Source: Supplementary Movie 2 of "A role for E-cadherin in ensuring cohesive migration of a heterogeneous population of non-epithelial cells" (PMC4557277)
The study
The authors film the posterior midgut (PMG) of living Drosophila embryos. It contains principal midgut epithelial cells (PMECs), interstitial cell precursors (ICPs) and adult midgut precursors; the last two are described as mesenchymal. They test what the adhesion molecule E-cadherin does in these cells.

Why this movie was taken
It is the wild-type reference for a matching movie of an E-cadherin (shotgun) mutant. The general PMG driver 48Y-Gal4 drives UAS-GMA-GFP, which labels cortical actin in midgut cells (shown in grey; brighter means more signal). Germ cells are not marked and leave dark spots in the labelled tissue. Single panel, two-photon microscopy, maximum projection of 3 z-slices of 1.5 µm. It begins at the initiation of germband retraction, with one frame every 2 min and 35 frames. No clock or scale bar is visible in the frames supplied; embryos were mounted dorsally or laterally, and which applies here is not stated.

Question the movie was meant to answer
How do the PMG cells of a wild-type embryo behave, and how are they arranged relative to one another, over this period?

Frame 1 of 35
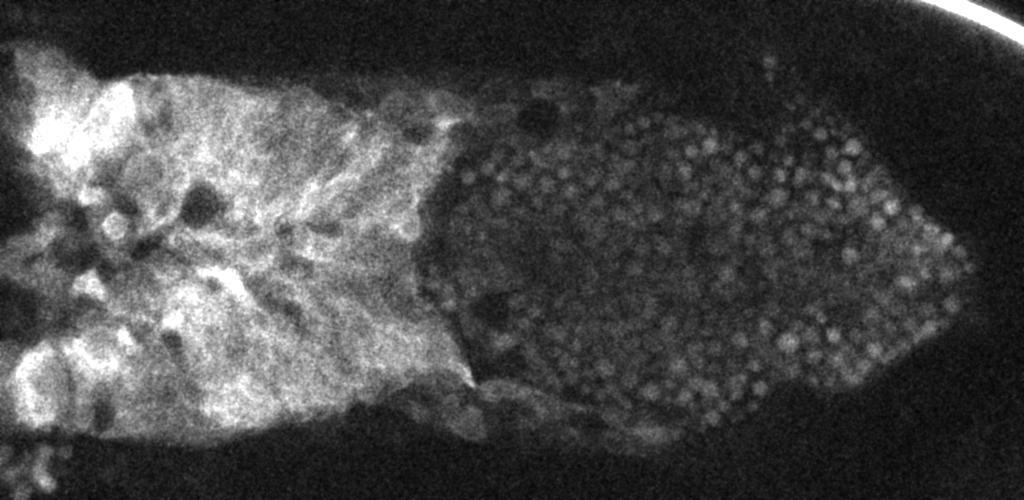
The posterior midgut is a cohort of endodermal cells that, in earlier work, leaves an epithelial pouch through a partial or full loss of epithelial organisation and migrates over the visceral mesoderm, eventually meeting the anterior midgut and enclosing the yolk. PMECs will form the gut lining, while ICPs and adult midgut precursors travel with them as mesenchymal cells. E-cadherin could hold such migrating cells together and keep them ordered; this embryo has it intact, so it sets the normal behaviour against which the shotgun mutant is judged.

At the start of germband retraction, the midgut cells form a broad, continuous mass abutting the yolk, whose granules glow faintly, probably by autofluorescence. GMA-GFP reports their cortical actin, and its streaks run lengthwise and obliquely toward the yolk, suggesting elongated, partly aligned cells in contact. The mass has two thick sides around an irregular, gap-filled middle, and its yolk-facing margin is concave, with the flanks further forward. Weakly labelled cells line the yolk beyond it. Some rounded dark spots are probably unmarked germ cells, though other gaps could be spaces between cells. The rounder, brighter cells in the interior may be mesenchymal, but one shared driver cannot identify them. Movement cannot yet be judged.

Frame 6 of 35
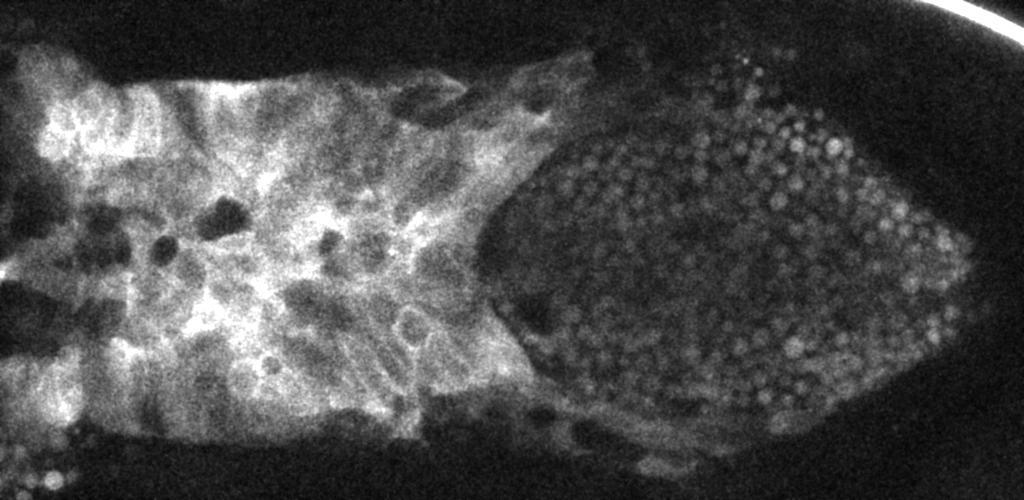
The midgut cells are now advancing over the yolk as a connected cohort. Their yolk-facing margin moves steadily forward through the interval while staying continuous and concave, and both flanks still lead. One flank has drawn out into a tapering prong along the yolk, although cells entering the imaged plane may add to it. Dark gaps in the rear shift forward less than the margin does, so the cohort is probably lengthening as well as being carried along; germband retraction could contribute to either motion.

Cortical GMA-GFP now outlines individual cells: narrow, slanted cells lie side by side behind one flank, consistent with PMECs keeping lateral contact as they move. Toward the middle are rounder profiles, and one newly distinct cell near the front has a complete actin ring. It could be mesenchymal, rounding for division or newly in the imaged plane. Several dark spots persist and travel with their neighbours, which supports unmarked germ cells rather than transient gaps.

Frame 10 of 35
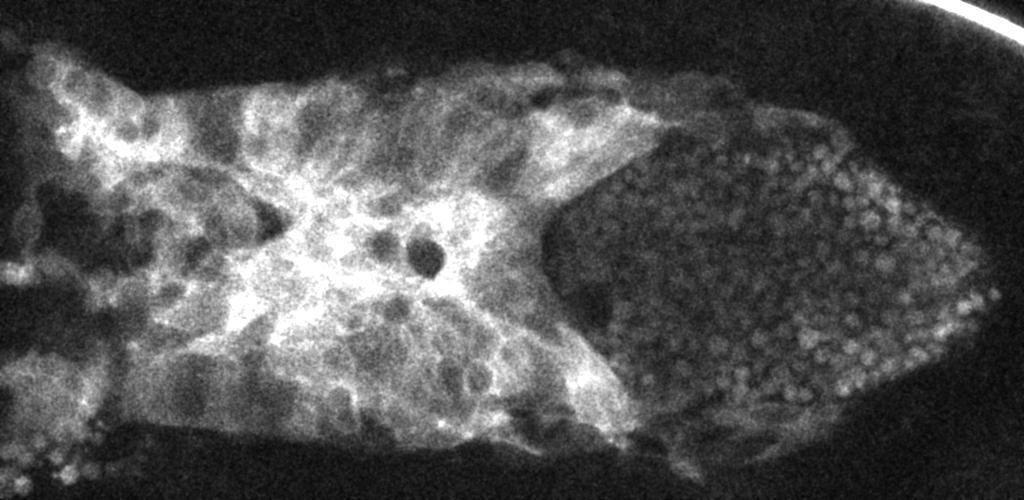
The midgut cells keep advancing over the yolk as one connected cohort, with the flanks gaining on the centre, so the concavity deepens. The central margin advances steadily, while the bright flank tips travel visibly further along the yolk. Its far end moves much less, so drift of the whole embryo cannot explain the advance. Interior dark spots nearly keep pace with the central margin, which suggests mainly group translation there, with most lengthening at the flanks. Flank PMECs may be migrating along adjacent visceral mesoderm, which is unlabelled here.

An arrangement is becoming clearer: broad, side-by-side cells along the outer flanks, probably PMECs, bracket a brighter core of rounder, crowded cells, possibly mesenchymal. GMA-GFP brightens in this core, from cortical actin enrichment or denser cell packing. One dim, rounded profile there darkens progressively as it moves forward, probably an unmarked germ cell entering the plane, though an opening space is possible. The earlier actin-ringed cell cannot be followed with confidence, so division remains unsupported.

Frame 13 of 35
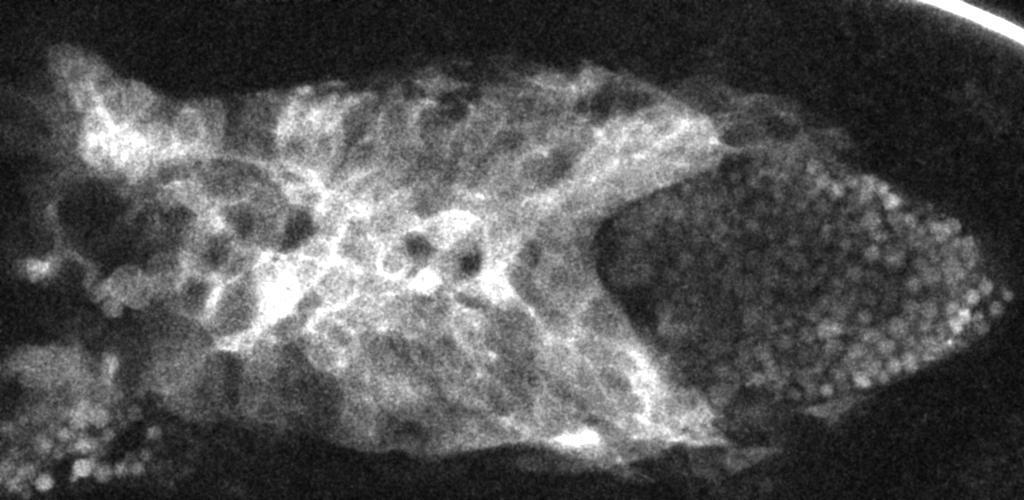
The midgut cells continue over the yolk as one cohort. Both flank tips outpace the central margin, and the flank with lagging, gappy outer cells moves furthest, filling in behind its tip. Fine GMA-GFP streaks run lengthwise along the other flank's prong, consistent with elongated cells, probably PMECs, advancing in contact with one another. Because the rear also shifts forward, group translation accounts for much of the motion, with germband retraction a possible contributor.

The central front now resolves as dim, rounded profiles with darker interiors, probably nuclei, between the yolk and a brighter actin-rich seam. This suggests cells packed without visible breaks, though not whether they are PMECs. Further back, the bright core opens into a network of rounded, dark-centred profiles, from loosening or a changing imaged plane. The darkest core spot shrinks abruptly at the start, then moves forward with its neighbour; a germ cell partly leaving the plane fits best, but a closing gap remains possible.

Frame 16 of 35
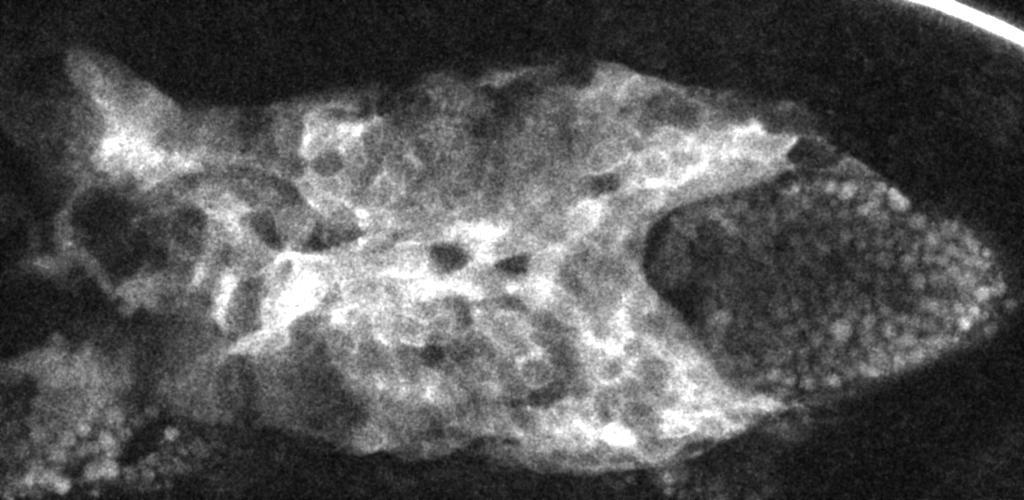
The cohort is stretching along its direction of travel while staying connected. Movement is graded: the rear shifts least, the core's dark spots further, the central margin further still, and both flank tips furthest, now at similar rates. The yolk's far end barely moves, so whole-embryo drift cannot explain this. The flanks are probably migrating actively while central cells are drawn along, though germband retraction could contribute.

The dim wedge of cells behind the central margin keeps its depth and its actin-rich rear border, so it advances as a unit. Behind it, the core's rounded network gives way to a more lengthwise, actin-rich band, and its two dark spots separate slightly and flatten, as though neighbours were squeezing or stretching them.

In both flanks, rounded profiles now lie in contact where streaks dominated; a changed plane may contribute, so elongation there is less certain than I suggested. A bright core cell forms a complete GMA-GFP ring and then disappears within a frame. Mitotic rounding is possible, but without visible daughters, passage through the plane fits equally.

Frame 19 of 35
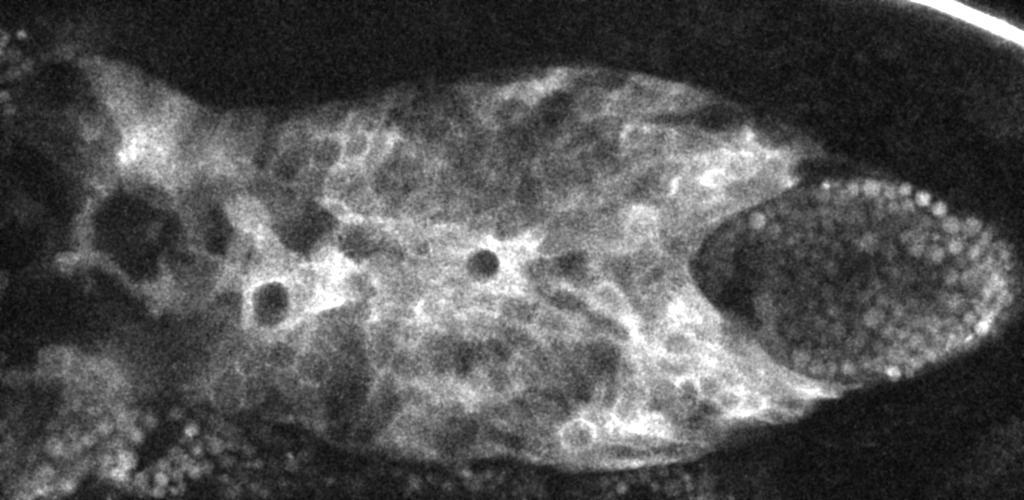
The cohort keeps advancing and stretching, but its two flanks no longer match. One flank pushes its tapering tip steadily along the yolk, outpacing the central margin, while the other's tip barely moves although the cells behind it keep their dense GMA-GFP. That flank may have slowed or turned out of the plane; the visible yolk also narrows beside it, which favours a plane change.

Of the core's two dark spots, the forward one moves faster and fades, widening their separation, while the rear one rounds into a sharp disc. This weakens my suggestion that both were being flattened. Further back, a dark slit becomes a round spot rimmed by actin-rich midgut cells, probably an unmarked germ cell enclosed by them, though a gap is possible.

Behind the central wedge, the actin-rich border lengthens into an oblique band toward the advancing flank, with a narrow cleft behind it. Cells there may be aligning under tension, but the front remains continuous.

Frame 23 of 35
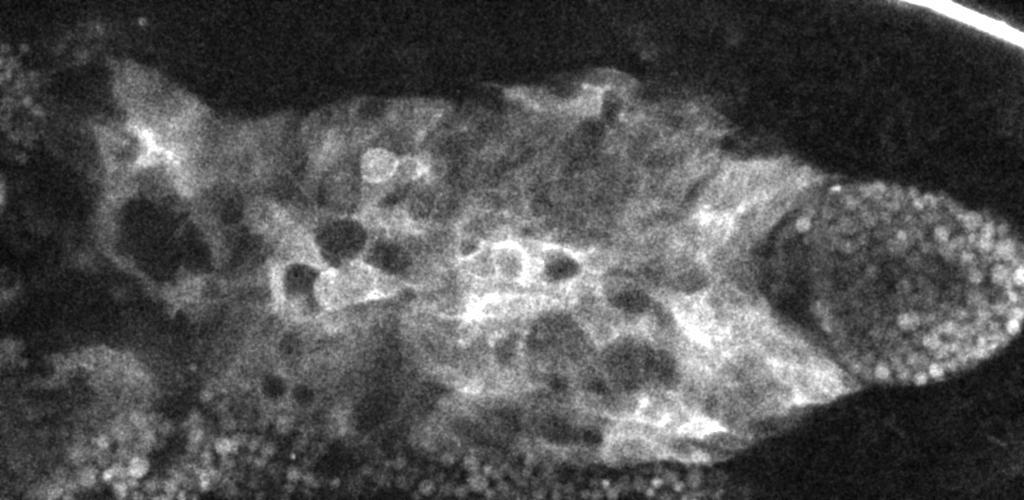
The midgut cohort keeps advancing, but its centre is now catching up with its flanks. Both flank tips slow and then nearly stop while the central margin moves on, so the concave front becomes shallower. The sharp dark core spot and the fainter one ahead of it travel about a fifth to a third further than the central margin, so the core is already starting to outpace the front. Flank cells may be meeting resistance or turning out of the plane. Nearby yolk granules also shift forward, so some central advance could be bulk flow or tissue displacement. The rear dark spot moves much less, so the core is still lengthening behind.

Oblique GMA-GFP streaks lead into one flank tip, restoring some support for elongated, aligned cells, probably PMECs. In contrast, rounded profiles become prominent inside: a ringed cell appears beside the core spot, an actin-rich patch in one flank resolves into unequal round profiles, and beside the rear dark spot one large oval cell becomes outlined, with no actin border crossing it. Mitotic rounding or passage through the plane could explain them. More dark profiles emerge behind the front, perhaps germ cells or gaps, yet the leading margin remains continuous.

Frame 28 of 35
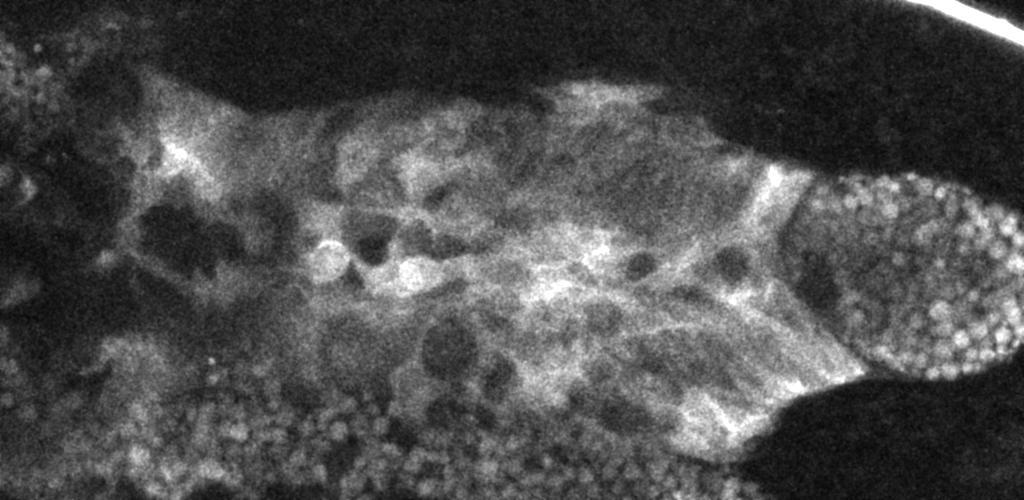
The midgut cells are still advancing, but the core now moves much faster than the front. The sharp dark core spot, probably a germ cell, closes on the central margin, which creeps forward, while the flank tips have almost stalled. Dark spots at the rear lag, so the core stretches behind while cells crowd toward the front. Flank cells behind the tips also keep coming, at roughly three-quarters of the core's pace, so crowding is not confined to the core. Mesenchymal cells and germ cells may be sliding forward past a slower PMEC layer, though this is a guess; other work describes the mesenchymal cells as attached to the PMECs and carried by them (PMC9281564).

In one flank, a broad oval profile gives way to slanted, roughly parallel GMA-GFP streaks that converge toward the tip, the clearest sign yet of elongated, side-by-side cells, probably PMECs. A changed plane may contribute.

At the rear of the core, a cell probably divides: the single oval cell becomes, within one frame (2 min), two actin-ringed cells filling about the same length, with the strongest actin where they meet. Two cells entering the plane could look similar, and the pair soon loses its outlines. Later, another core cell rounds up with an incomplete actin rim. The front stays continuous.

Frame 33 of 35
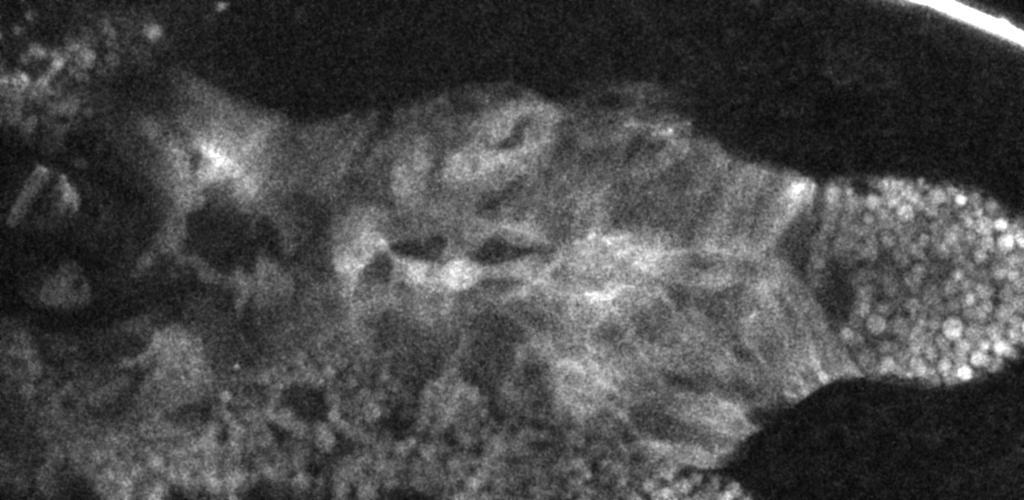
The cohort's front has almost stopped while its rear keeps coming, so the midgut is now compacting lengthwise. The central margin and flank tips barely move, but the rear actin-rich patch and the cavity beside it shift steadily forward, reversing the earlier lag. Cells may be meeting resistance ahead while tissue behind is still carried along.

Narrow, slanted GMA-GFP streaks now lie in parallel in both flanks, bracketing a brighter, rounder-celled core. This strengthens the picture of elongated PMECs in lateral contact around probable mesenchymal cells, with no break at the front.

Of the front dark spots, the leading one slows and fades, while the one behind moves forward and blurs, so germ cells leaving the plane fit best. Further back, two dark profiles become pointed, lengthwise slits, which fits spaces between cells or squeezed germ cells.

Two rounded core cells show complete actin rings together, then lose them within one frame, leaving bright, irregular profiles. They may have rounded and respread; no daughters are visible.

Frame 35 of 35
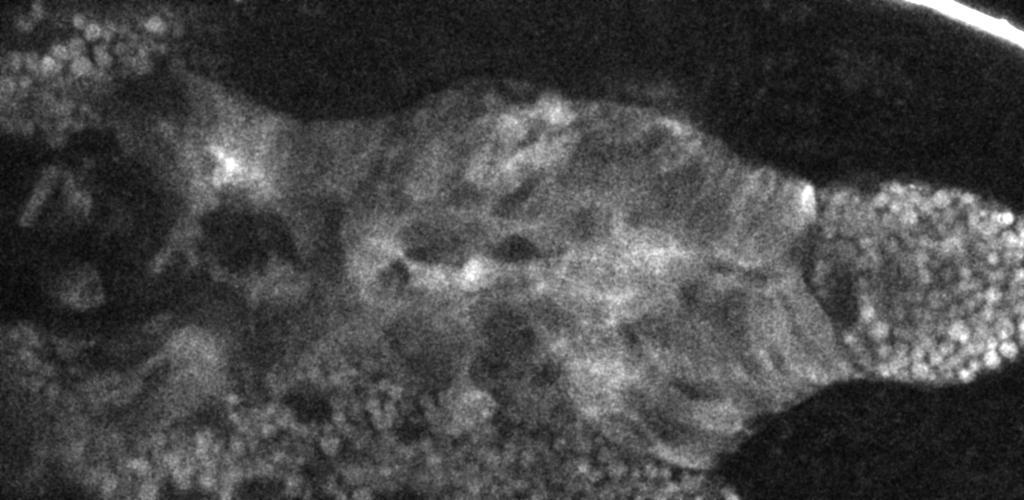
The midgut cells are still closing up lengthwise, but the centre of the front now moves again. The rear actin-rich patch, its cavity and the core's dark profiles shift forward together by similar small amounts, consistent with carriage as a group. The flank tips hold nearly still while the central margin advances and flattens the concavity. The dim yolk region ahead barely moves, so bulk yolk flow explains this step less well than cells filling the notch, though a changed plane could contribute.

Of the two core slits, the forward one loses its tapering end and rounds up, while the rear one broadens into a dim oval. This favours squeezed germ cells relaxing or shifting through the plane over fixed spaces between cells.

Slanted, parallel GMA-GFP streaks persist near both flank tips around the bright core. The wild-type cohort therefore ends connected, with probable PMECs side by side and rounder, probably mesenchymal cells inside; cell identities remain inferred.

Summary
In earlier work, posterior midgut cells leave an epithelial pouch and migrate along visceral mesoderm to help enclose the yolk. E-cadherin, intact here, could keep the PMECs in contact, but the movie does not test this. At 0 min the midgut cells form a connected mass with a concave front. From 0 to about 30 min (frames 1–16) they advance over the yolk with both flanks leading. The rear moves least, so by 36 min (frame 19) the cohort is about half as long again. One flank tip slows from about 30 min and both have nearly stopped by about 44 min (frame 23), so the centre catches up, while core cells outpace the front (36–54 min, frames 19–28). By 64 min (frame 33) the front has nearly stalled while the rear shifts forward, shortening the cohort slightly. At 68 min (frame 35) the concavity is shallow. Slanted, side-by-side cells, probably PMECs, flank an actin-rich core with rounder cells. Germband retraction and a changing imaged plane may contribute to these movements.

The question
The movie answers this partly. It shows clearly that wild-type PMG cells advance as one connected cohort with no visible break at the leading margin (frames 1, 10, 19, 28 and 35). Their arrangement is less certain. Narrow, roughly parallel cells lie side by side in the flanks, best seen in frames 28, 33 and 35, around a brighter core with rounder cells and dark spots, probably germ cells (frames 10, 19 and 28). This fits the published arrangement of PMECs outside, against the mesoderm, with mesenchymal cells sandwiched between them (PMC8167899), but one driver labels them all, so identities here are inferred. Rounded flank profiles around frame 16 show that the order is not equally visible throughout. In the matching shotgun movie, the labelled mass looks patchier, with larger dark spaces and, late on, a bright cell projecting ahead of an uneven front. With one embryo each, in different views, this only suggests that E-cadherin keeps the cohort ordered.

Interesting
The flank tips stall while the centre and core catch up (frames 16–33). The tips may meet resistance or turn out of the plane while inner cells slide past or are pushed; PMECs could also be packing into an epithelium, which is reported to begin around germband retraction (PMC9281564). I am fairly confident of the sequence in this plane, but not of its cause. Deep volumetric tracking with a visceral mesoderm marker, plus laser cuts behind the flanks, would separate active migration from pushing.

Some cells probably divide during migration. One oval core cell (frame 23) becomes two ringed cells with a shared actin-rich border one frame later, filling about the same length; confidence is moderate, since cells entering the plane could look similar. Other core cells show complete actin rings that vanish within a frame (frames 15 and 29) without clear daughters, so division there is less certain. A histone-RFP marker and faster, deeper stacks would tell.

Dark core profiles change shape: one slit becomes an actin-rimmed disc by frame 19, and later spots become slits and then partly round up (frames 33–35). Germ cells may be squeezed by crowded midgut cells, though gaps or plane changes could look similar; confidence is moderate to low. A germ-cell membrane marker alongside GMA-GFP would test this.

